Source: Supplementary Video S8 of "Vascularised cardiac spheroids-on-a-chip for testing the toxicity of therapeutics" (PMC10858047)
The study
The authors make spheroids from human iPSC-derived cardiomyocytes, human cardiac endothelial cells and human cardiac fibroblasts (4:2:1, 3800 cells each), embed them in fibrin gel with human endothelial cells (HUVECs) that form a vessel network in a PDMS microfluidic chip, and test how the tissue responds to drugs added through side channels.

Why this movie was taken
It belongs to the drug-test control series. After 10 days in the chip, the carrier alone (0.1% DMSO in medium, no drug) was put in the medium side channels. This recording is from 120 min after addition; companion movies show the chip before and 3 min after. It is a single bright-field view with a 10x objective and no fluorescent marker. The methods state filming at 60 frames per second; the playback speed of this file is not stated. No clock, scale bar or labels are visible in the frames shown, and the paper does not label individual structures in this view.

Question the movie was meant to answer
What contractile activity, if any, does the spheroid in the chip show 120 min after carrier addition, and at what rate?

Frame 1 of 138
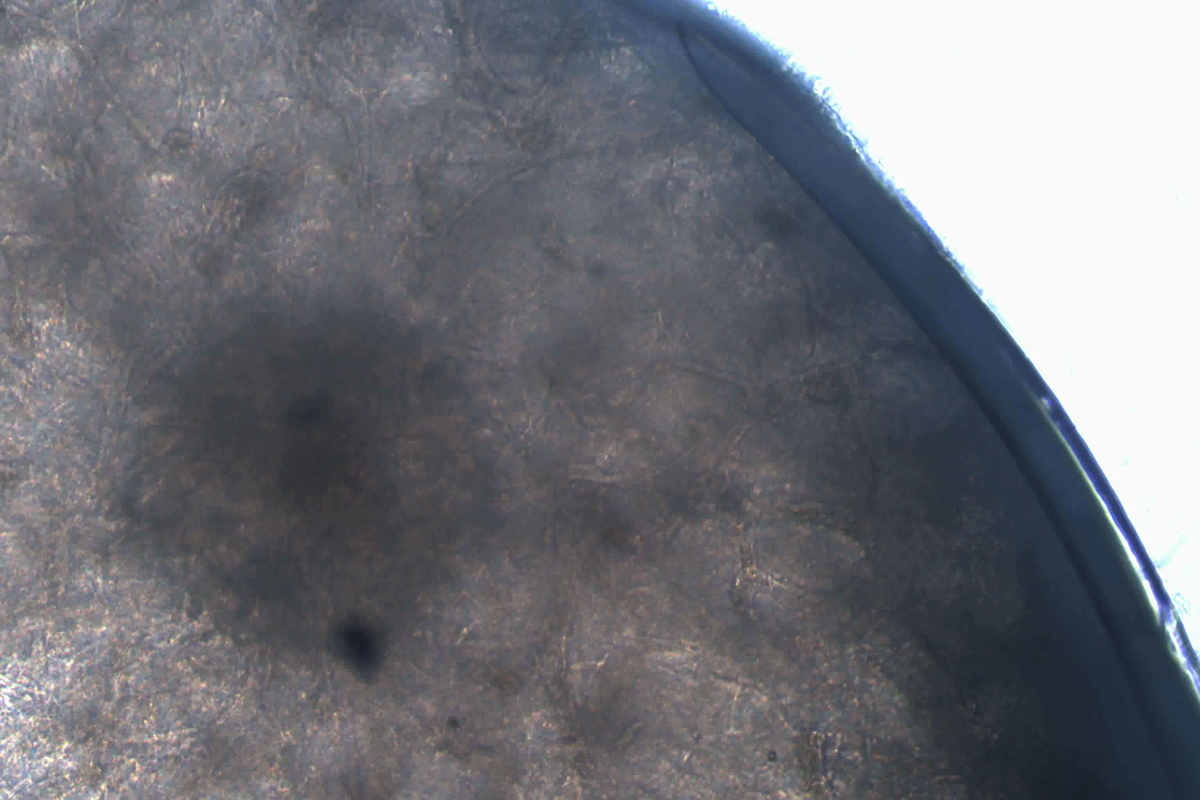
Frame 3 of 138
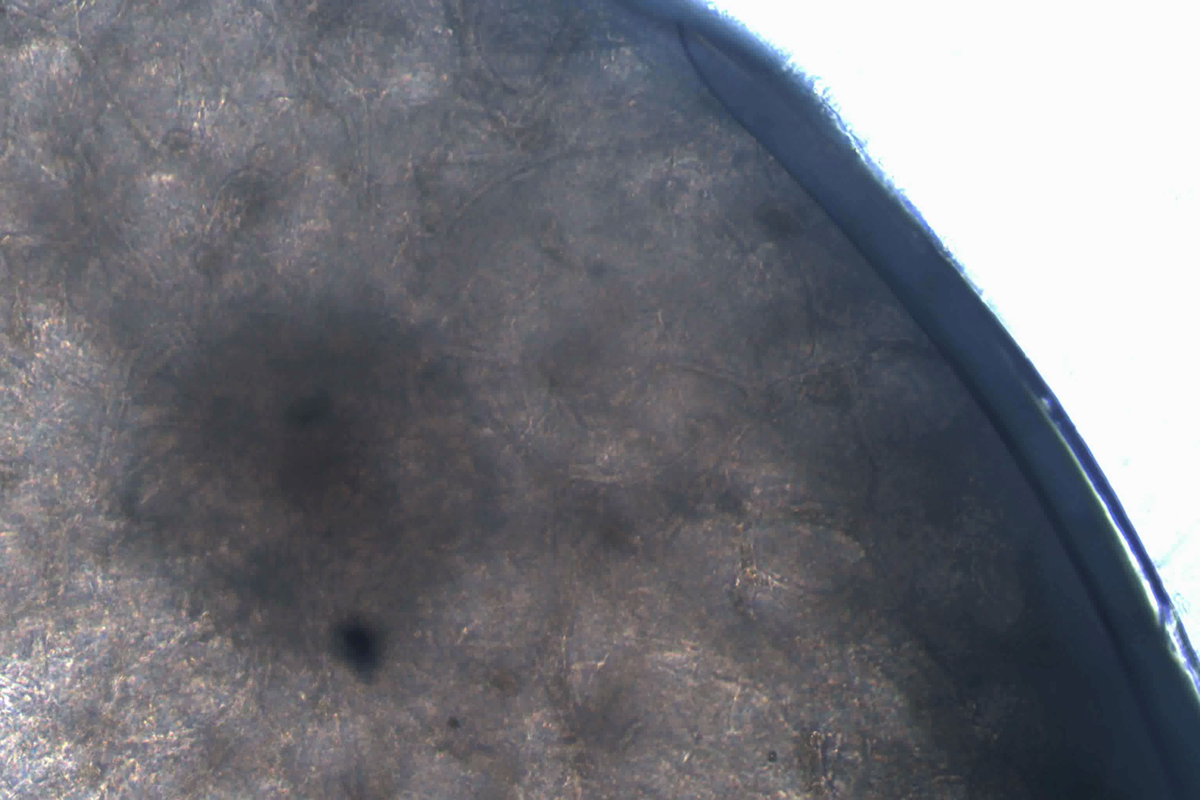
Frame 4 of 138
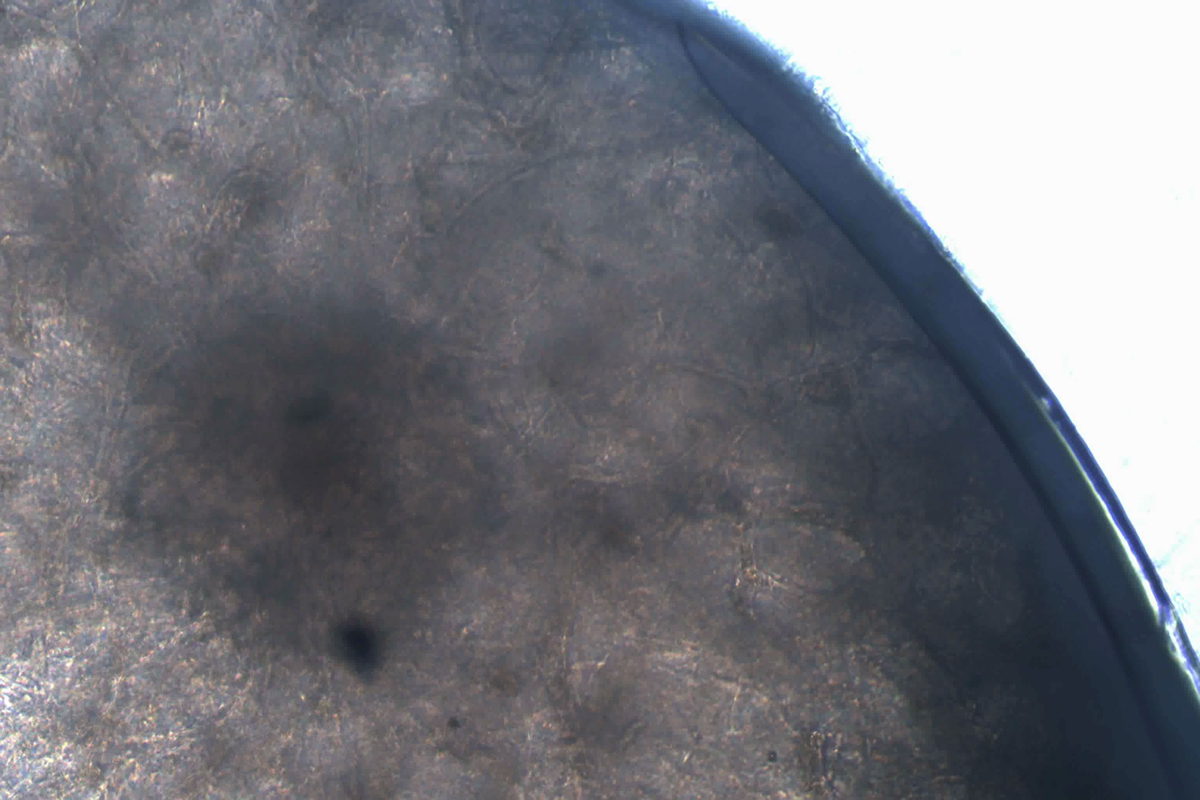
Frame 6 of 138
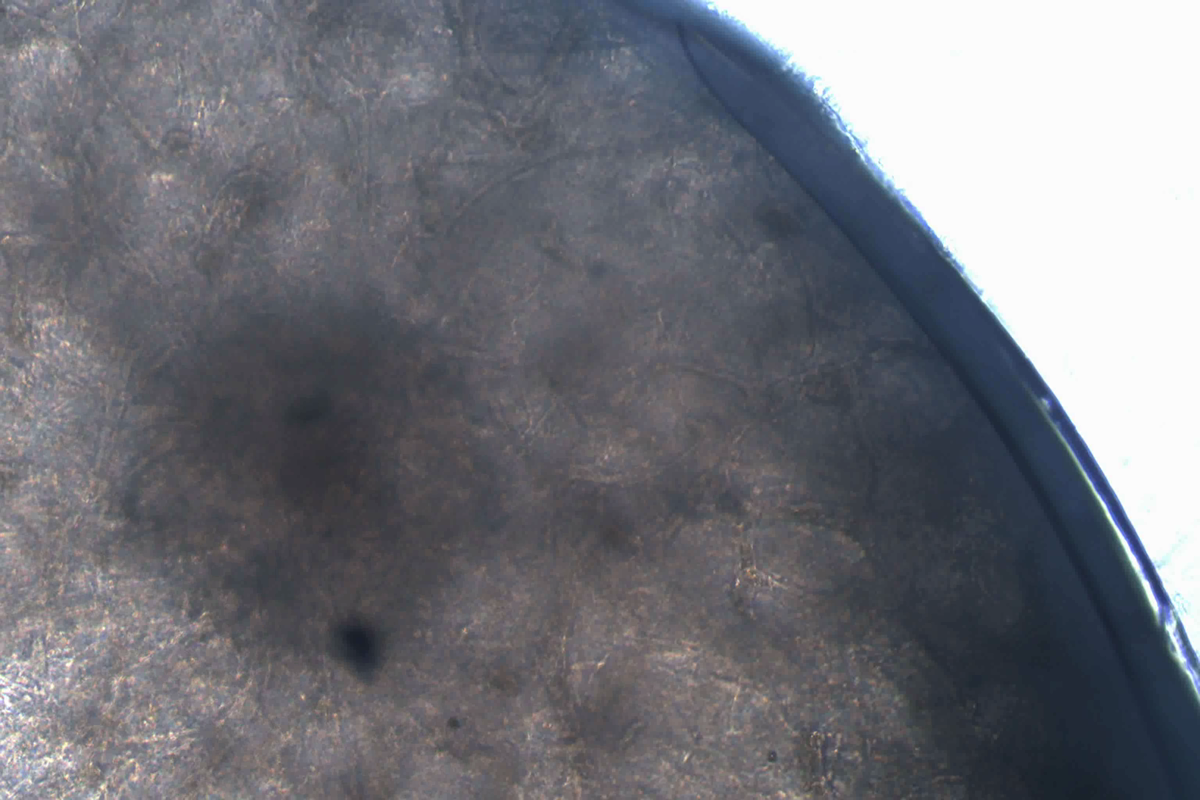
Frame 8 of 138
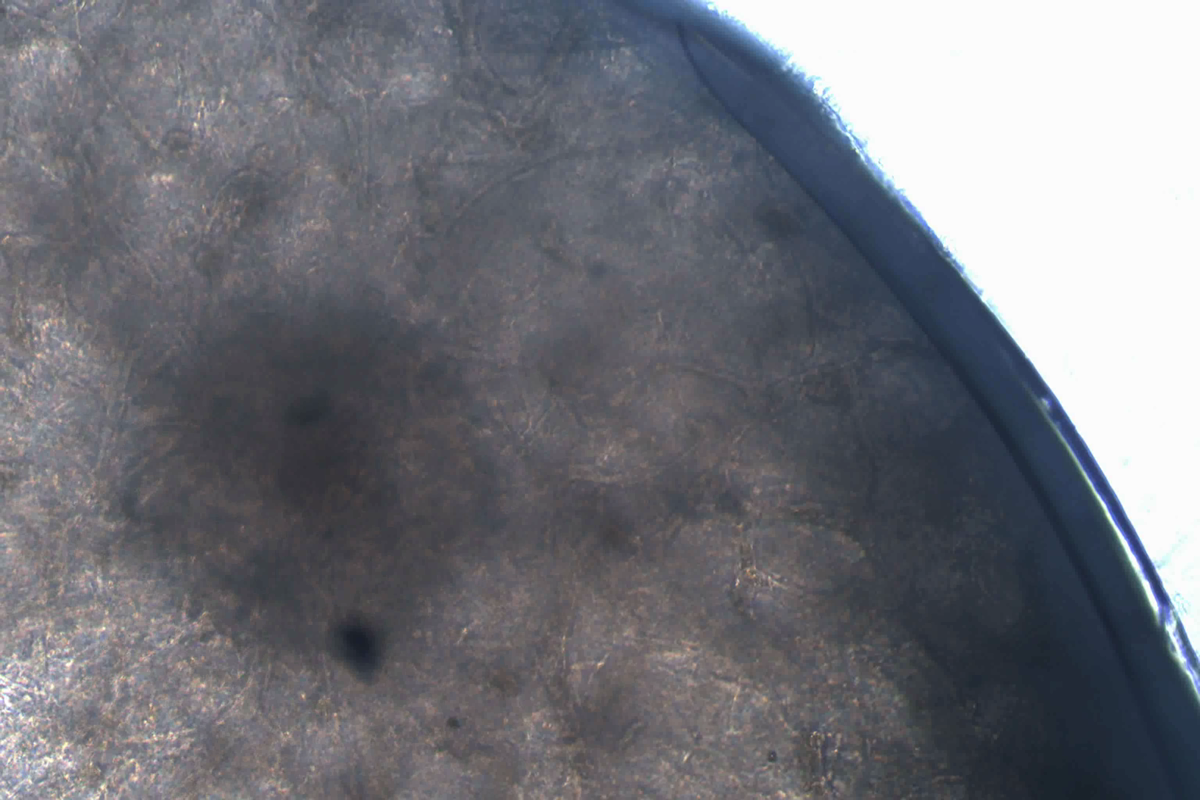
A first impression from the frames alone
Vehicle control may slow transiently by almost exactly two-fold, then recover. The notes give about 6.0 frames per beat before addition, 12.3 at 3 min and 6.5 here. A vehicle-only control would be expected to stay nearly constant, and a ratio close to 2 suggests possibilities beyond gradual slowing. These include 2:1 capture, where the muscle follows every second pacemaker impulse, and a two-fold difference in file timing. Cooling, flow or fresh medium could also slow the pacemaker. This matters because an early drug effect would be judged against this control. The comparison is from the notes; the companion movies are not shown here.

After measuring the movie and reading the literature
One chip's beat rate halves, then recovers
In one filmed chip, a lab-grown heart spheroid beat about half as fast three minutes after carrier-only medium was added and was nearly back to its starting rate at two hours, an early slowing that the source paper already plots and discusses.

What is untested comes first. No timestamps survive in the decoded files, no carrier-only chip other than this one was filmed, and no medium-only or temperature control is shown. The cause of the slowing is therefore open.

The observation holds in 1 of 1 carrier-only chip series. Tissue movement gives 14 beats at 6.0 frames per beat before addition (S6), 6 beats at 12.2 at 3 min (S7) and 21 beats at 6.5 at 120 min (S8). Relative rates are 1, 0.49 and 0.92. A second chip that received vandetanib in DMSO also slows, from 6.6 to 11.3 frames, but it contains drug and is not a carrier replicate.

One artefact nearly matches the S7 beat: the files refresh their compression every 12 frames, and suspension movies show a false rhythm from this alone. Some of the S7 signal does fall on refreshes (0.31 of upward motion against 0.08 expected). Yet with refresh frames excluded S7 still repeats at lag 12 (correlation 0.83), and the static chip wall does not. The beat is real; its exact period is less certain.

The special two-fold readings fare poorly. All seven files tested repeat frames in almost the same cadence, which makes a two-fold timing difference unlikely though not impossible. For 2:1 capture, none of 5 S7 intervals shows movement at half-cycle, and an added bump of one tenth of a beat would have been detected. The second chip's ratio is 1.71 and the paper's averages are graded. A silent electrical impulse would not be seen.

The source paper already reports this. Its text gives 0.64 of the starting rate in chips three minutes after carrier alone, against 0.93 in suspension, and describes greater carrier susceptibility and an initial transient drop. Fig. 7A plots about 40, 25 and 49 beats/min, and Fig. 7B marks the carrier drop with a dashed line for comparison with drug. The reader's worry about a moving control is thus already met by the authors' own comparison.

The authors blame DMSO. Cooling is a plausible alternative, since human stem-cell cardiomyocytes slow linearly as they cool, but suspension spheroids barely slowed, and contraction width did not lengthen consistently, both of which count against simple cooling. Medium-only and temperature-controlled chips would decide. Observation confirmed; transient slowing supported; exact two-fold mechanism not supported; low novelty.

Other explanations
1) 2:1 capture or exit block, about 4%. For: ratio 2.03 in one chip. Against: S7 shows no half-cycle movement in 0 of 5 intervals (mean -0.020 of beat amplitude, SE 0.011; injected bumps of 0.05, 0.1 and 0.2 raise the statistic to 0.016, 0.051 and 0.122, so movement of about 0.1 would be seen). The second chip gives 1.71, and device means are intermediate: 0.64, 0.68 and 0.54 at 3 min, about 0.87 at 15 min for DMSO. Not tested: a silent electrical impulse, which needs calcium or voltage recording.
2) Two-fold difference in file timing, about 5%. Against: same repeat-frame cadence; S7 contraction width rises 1.3-1.4 fold while the rest of the cycle rises from 3.7 to 9.4 frames; the authors also count a drop. Not tested: timestamps.
3) Coding refresh mistaken for beats, under 3%. For: S7 onset phase and the 0.31 share. Against: refresh-excluded correlation and wall control.
4) Aliasing of a faster rhythm, under 5%: multi-frame contraction profiles and published counts argue against it; not excluded without timestamps.
5) A different spheroid in S7, about 5%: framing differs; chip edge and dark spot look similar; identity is not labelled.

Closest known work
PMC10858047 (passages and figures opened; the source and nearest): the same carrier-only slowing and recovery, averaged over at least 3 chips. Left as new: only the single-chip values, 0.49 at 3 min (mean 0.64) and 0.92 at 120 min (mean about 1.17 by eye).
PMC10098744 (passages opened): hiPSC-cardiomyocyte beat frequency falls with cooling and reaches zero near 20.7 C. Same direction; differs in plated cells, controlled temperature and no carrier.
PMC12900431 (abstract opening only, not opened): phase resetting and entrainment in hiPSC-CM spheroids; related to capture, no carrier effect in the part shown.

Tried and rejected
Raw frame difference: dominated by refresh and repeated frames. Dense optical flow: no output. Suspension S10 and S11: only drift and a false 12-frame sawtooth, so no rate claimed. Contraction width: S12 to S13 rises at 40% height (2.21 to 3.33) but not in the half-height fit (2.17 to 1.95), so slower contraction is not used as evidence for cooling. Refresh share: high in S7 (0.31), which weakens its exact period. Amplitudes were not compared because focus and framing differ. Literature searches; none of the listed titles or abstract openings reported the same carrier effect apart from the source.

